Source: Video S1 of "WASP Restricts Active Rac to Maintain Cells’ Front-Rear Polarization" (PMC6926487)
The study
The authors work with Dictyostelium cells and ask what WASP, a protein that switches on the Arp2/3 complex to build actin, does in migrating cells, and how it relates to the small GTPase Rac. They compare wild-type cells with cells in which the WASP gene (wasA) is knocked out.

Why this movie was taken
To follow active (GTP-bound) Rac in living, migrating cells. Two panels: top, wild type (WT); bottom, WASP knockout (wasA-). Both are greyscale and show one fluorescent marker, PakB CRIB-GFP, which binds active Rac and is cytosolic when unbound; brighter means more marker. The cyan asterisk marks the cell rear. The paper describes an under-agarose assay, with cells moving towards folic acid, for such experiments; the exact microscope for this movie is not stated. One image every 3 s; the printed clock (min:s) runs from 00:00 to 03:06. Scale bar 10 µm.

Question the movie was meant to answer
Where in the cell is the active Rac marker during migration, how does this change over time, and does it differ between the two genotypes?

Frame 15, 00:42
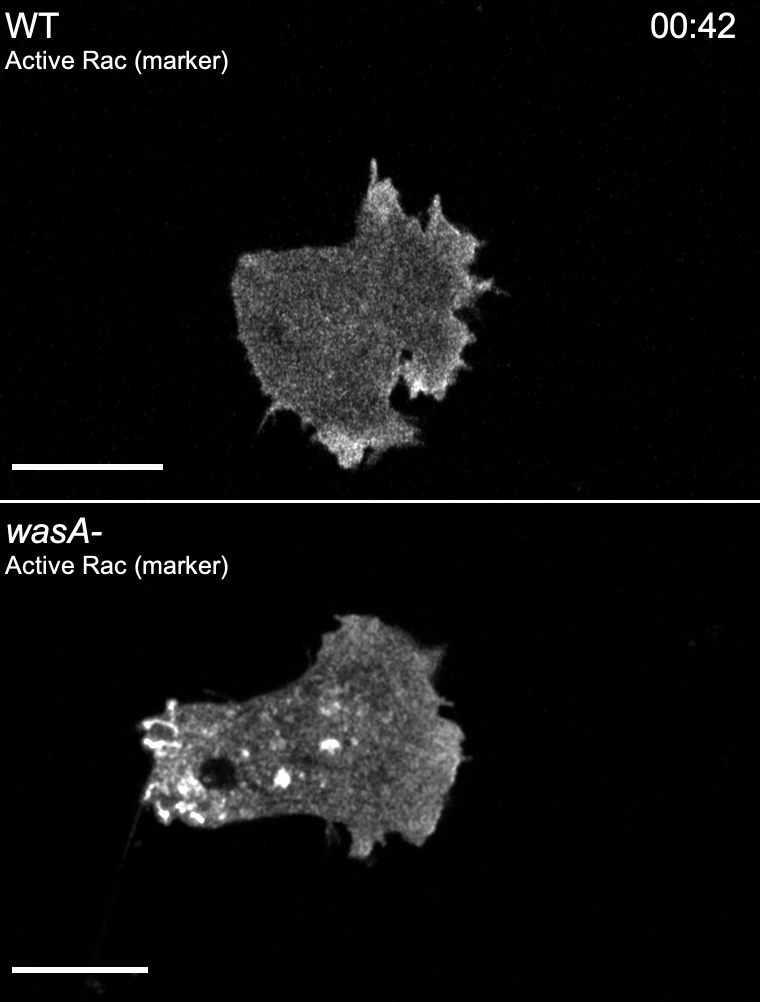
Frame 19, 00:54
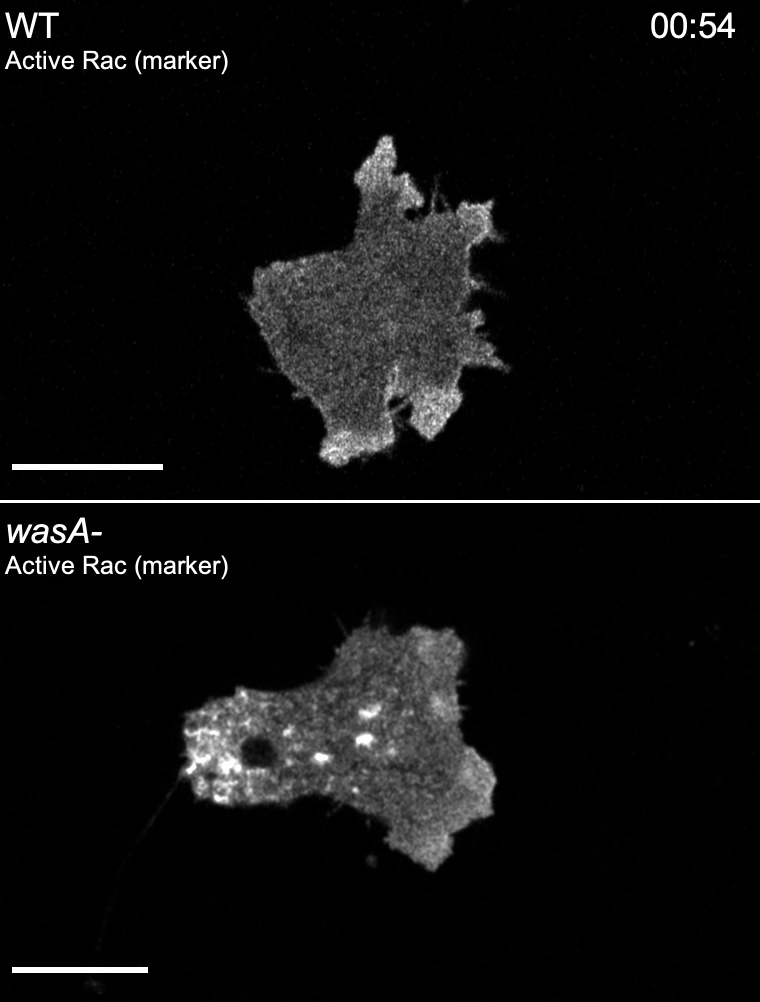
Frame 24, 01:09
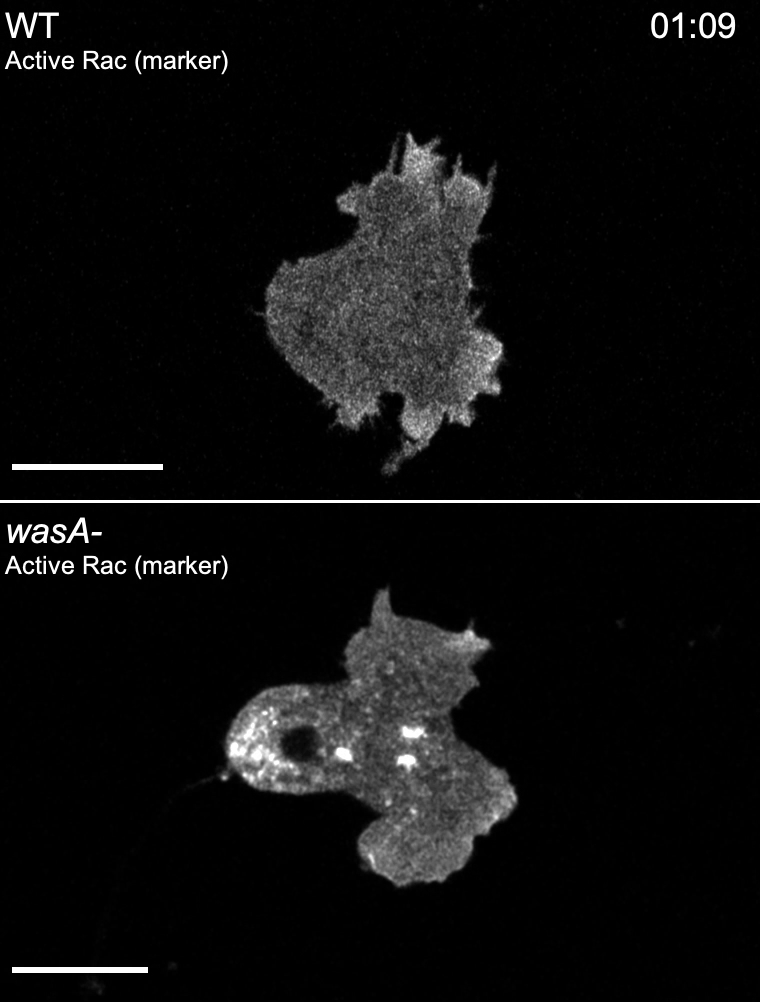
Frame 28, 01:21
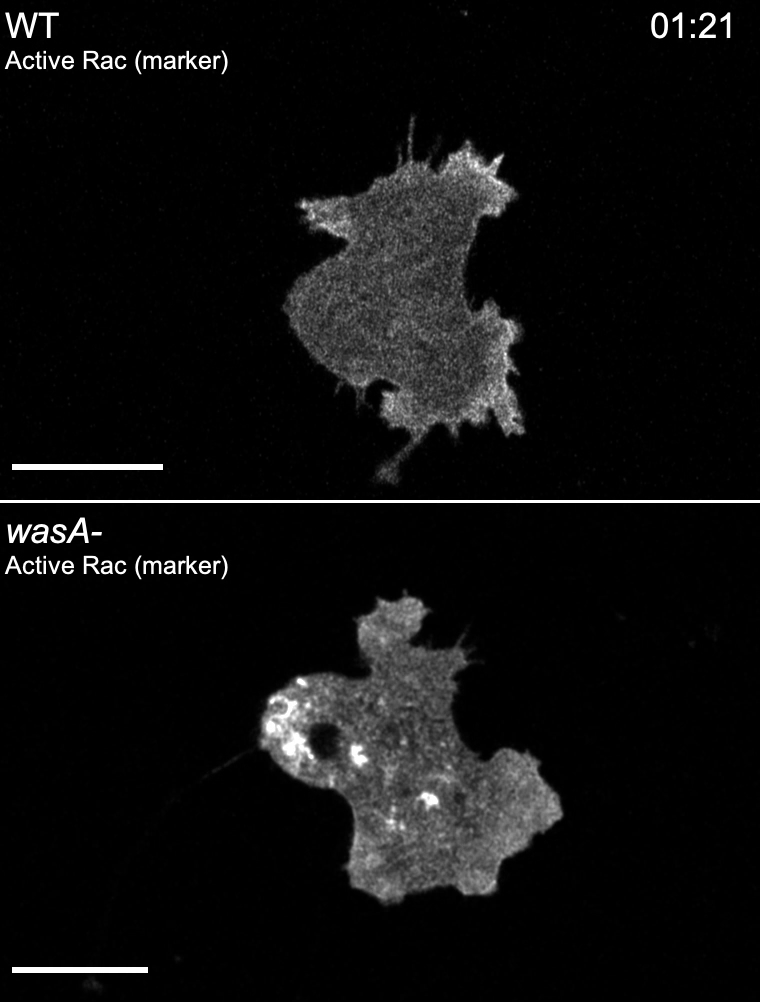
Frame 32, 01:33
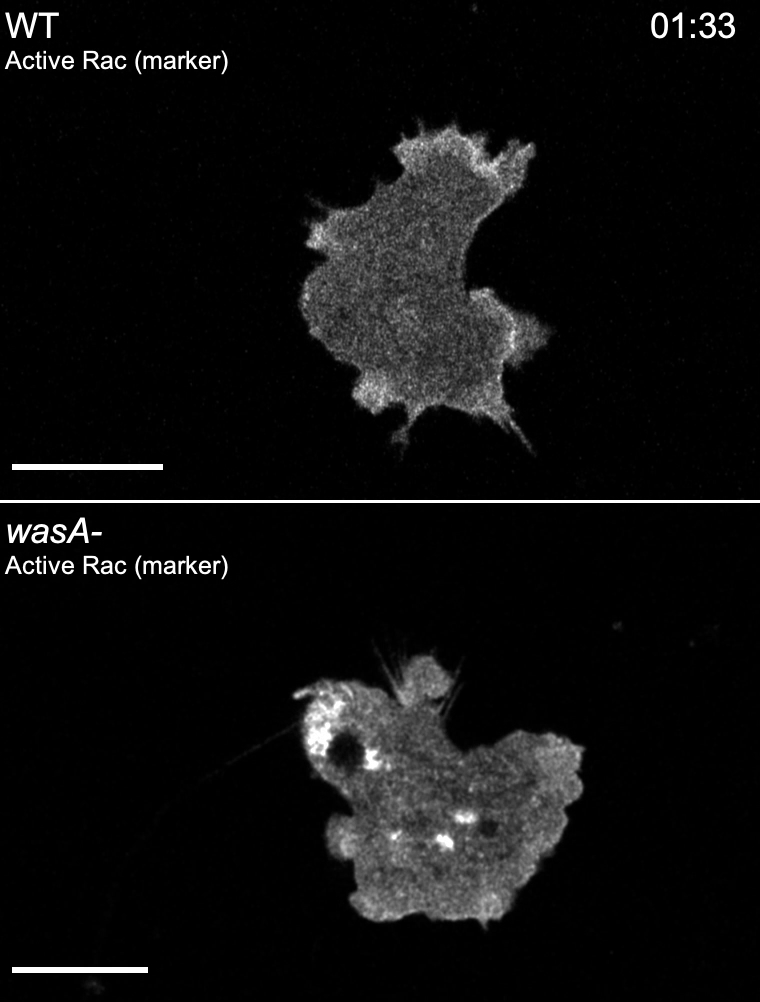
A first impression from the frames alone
The brightest active-Rac signal is at a membrane that mostly retracts; new protrusions arise from only moderately marked places. Frames: the rear rods, loops and mesh are far brighter than any front lobe, yet this edge moves inward for almost the whole movie. The flank bud that really pushes out (01:30 to about 01:48) starts beside the bright cap and carries only moderate marker. The bright finger at 01:30-01:33 looks drawn out rather than pushed. Known: GTP-Rac at the membrane normally engages SCAR/WAVE and Arp2/3. Inference: rear Rac may be uncoupled from protrusion, because it sits on internal or tubulated membrane, because SCAR is missing or inactive there, or because contractility and membrane geometry win. This refines the simple idea that misplaced Rac means misplaced protrusion.

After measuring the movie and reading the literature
Brightest active Rac in a retracting tail
In the one crawling Dictyostelium cell without WASP that could be measured, the strongest signal for active Rac, the switch that normally makes the cell edge push out, sat in a tail that was always pulled forward, while nearly all new protrusions formed elsewhere; why this Rac does not push was not tested.

Active Rac normally marks where a Dictyostelium cell pushes out. The first reader noticed that in the WASP-null cell of Video S1 the brightest marker sits in a tail that mostly moves inward. First, what could not be tested: the movie has one plane, one marker and one wasA- cell, with no SCAR, myosin or membrane channel, so the cause is open.

What is seen holds up in that cell. The rear is brighter than the rest of the rim in 51 of 51 frames, and its edge retracts at 61 of 61 start times, by about 8 µm/min. In the one wild-type cell the same method gives the expected result: bright rim protrudes. In the mutant, marker and protrusion still go together outside the rear cap but not within it. Of 40 new lobes, 1 lay within 6 µm of the cap centre, where chance would give about 5 or more. The bright finger at frames 30-32 is left behind by the retreating body.

Some measurements cut against the reading. Most rear signal lies 0.6-2.3 µm inside the outline, so a membrane location is not shown, and the outermost cap edge itself is only modestly marked. The marker-protrusion relation weakens at longer lags. Brighter cap edge does not retract more slowly, so no local brake is seen. In Video S3 both CRIB-mutant cells carry rear marker but their fronts are brighter, and one rear retracts at only 69% of start times. The full pattern therefore did not repeat.

Of the proposed reasons, missing SCAR is unlikely: Fig. 1B shows SCAR/WAVE in the rear of all three printed wasA- cells. Fig. 1D, apparently this same cell, shows F-actin on the outer rear structures, though some cap material has marker without actin. The authors say the rear assembly recruits SCAR and Arp2/3 and slows the cell. A break after actin assembly is thus my best guess, at 0.55; internal membrane is the main rival. Rear myosin II is itself perturbed in these mutants.

The nearest known work is the source paper, which describes the rear assembly but, in what I read, does not relate marker to edge movement. Rac1-GTP peaking during retraction is known in mammalian cells, and active Rac too broad to set SCAR position is known in Dictyostelium cups. What remains new is a small measurement in one cell. The next test is Rac marker, SCAR and F-actin together in many wasA- cells, in three dimensions, with a Rac-binding-dead probe.

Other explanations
1) SCAR absent at the rear: about 0.05. Against: Fig. 1B, 3 of 3 printed cells and profiles. SCAR present but inactive is not excluded.
2) Signal largely on internal or tubulated membrane: about 0.25. For: peak 0.6-2.3 µm inside the outline; actin-free cap material and blobs. Against: outer cap actin-positive. Non-specific probe accumulation belongs here: I found no Rac-binding-dead probe in the parts read. The Rac inhibitor EHT1864 does release the marker from WT membrane, but the wasA- rear was not tested.
3) Contractility or tension overrides pushing: about 0.1 alone, may combine. For: steady retraction; refractory neutrophil rear (PMC8595366, abstract). Against: tail myosin II is itself perturbed in wasA- cells. No myosin channel here.
4) Out-of-plane protrusion: not testable in one plane, about 0.05.
5) Saturation, repeated frames or display artefact: not supported.

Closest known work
Nearest: PMC6926487 (source, opened) reports the bright rear Rac, SCAR, Arp2/3 and actin and a rear that slows the cell. Left as new: the edge-velocity measurement, the 1-of-40 lobe count and the local loss of the marker-protrusion relation, all in one cell.
PMC5800805 (opened at passages): wasA- cells have normal pseudopods, poor tail retraction, perturbed tail myosin II; no Rac marker in the passages read.
PMC8942371 (opened at passages): in adherent mammalian cells Rac1-GTP peaks at maximal retraction velocity and restrains retraction. Same: high Rac-GTP on a retracting edge. Differs: cell type, transient cycles, no WASP loss.
PMC5154761 (opened at passages): in Dictyostelium cups the active-Rac distribution is too broad to account for the narrow SCAR ring. Same probe family and the same idea that Rac alone does not set output; different structure.
Abstracts only: PMC8595366 (neutrophil rear refractory through myosin II), PMC11658709 (Dictyostelium Rac1 also regulates bundlers at the posterior cortex), PMC10297213 (simulation: edge velocity follows Rac activation rate, not level).

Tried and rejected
Saturation, repeated frames, bleaching as causes: not supported. The whole mutant edge uncoupled: rejected, the rest keeps rho 0.30. Brighter cap edge retracts slower or faster: no relation. No SCAR or actin at the rear: contradicted by Fig. 1B and 1D. "Brightest at the rear" as a general rule for cells without WASP-Rac binding: failed in 2 of 2 CRIB-mutant cells. Always-retracting rear in these cells: failed in dCRIB of Video S3 (69% of start times).

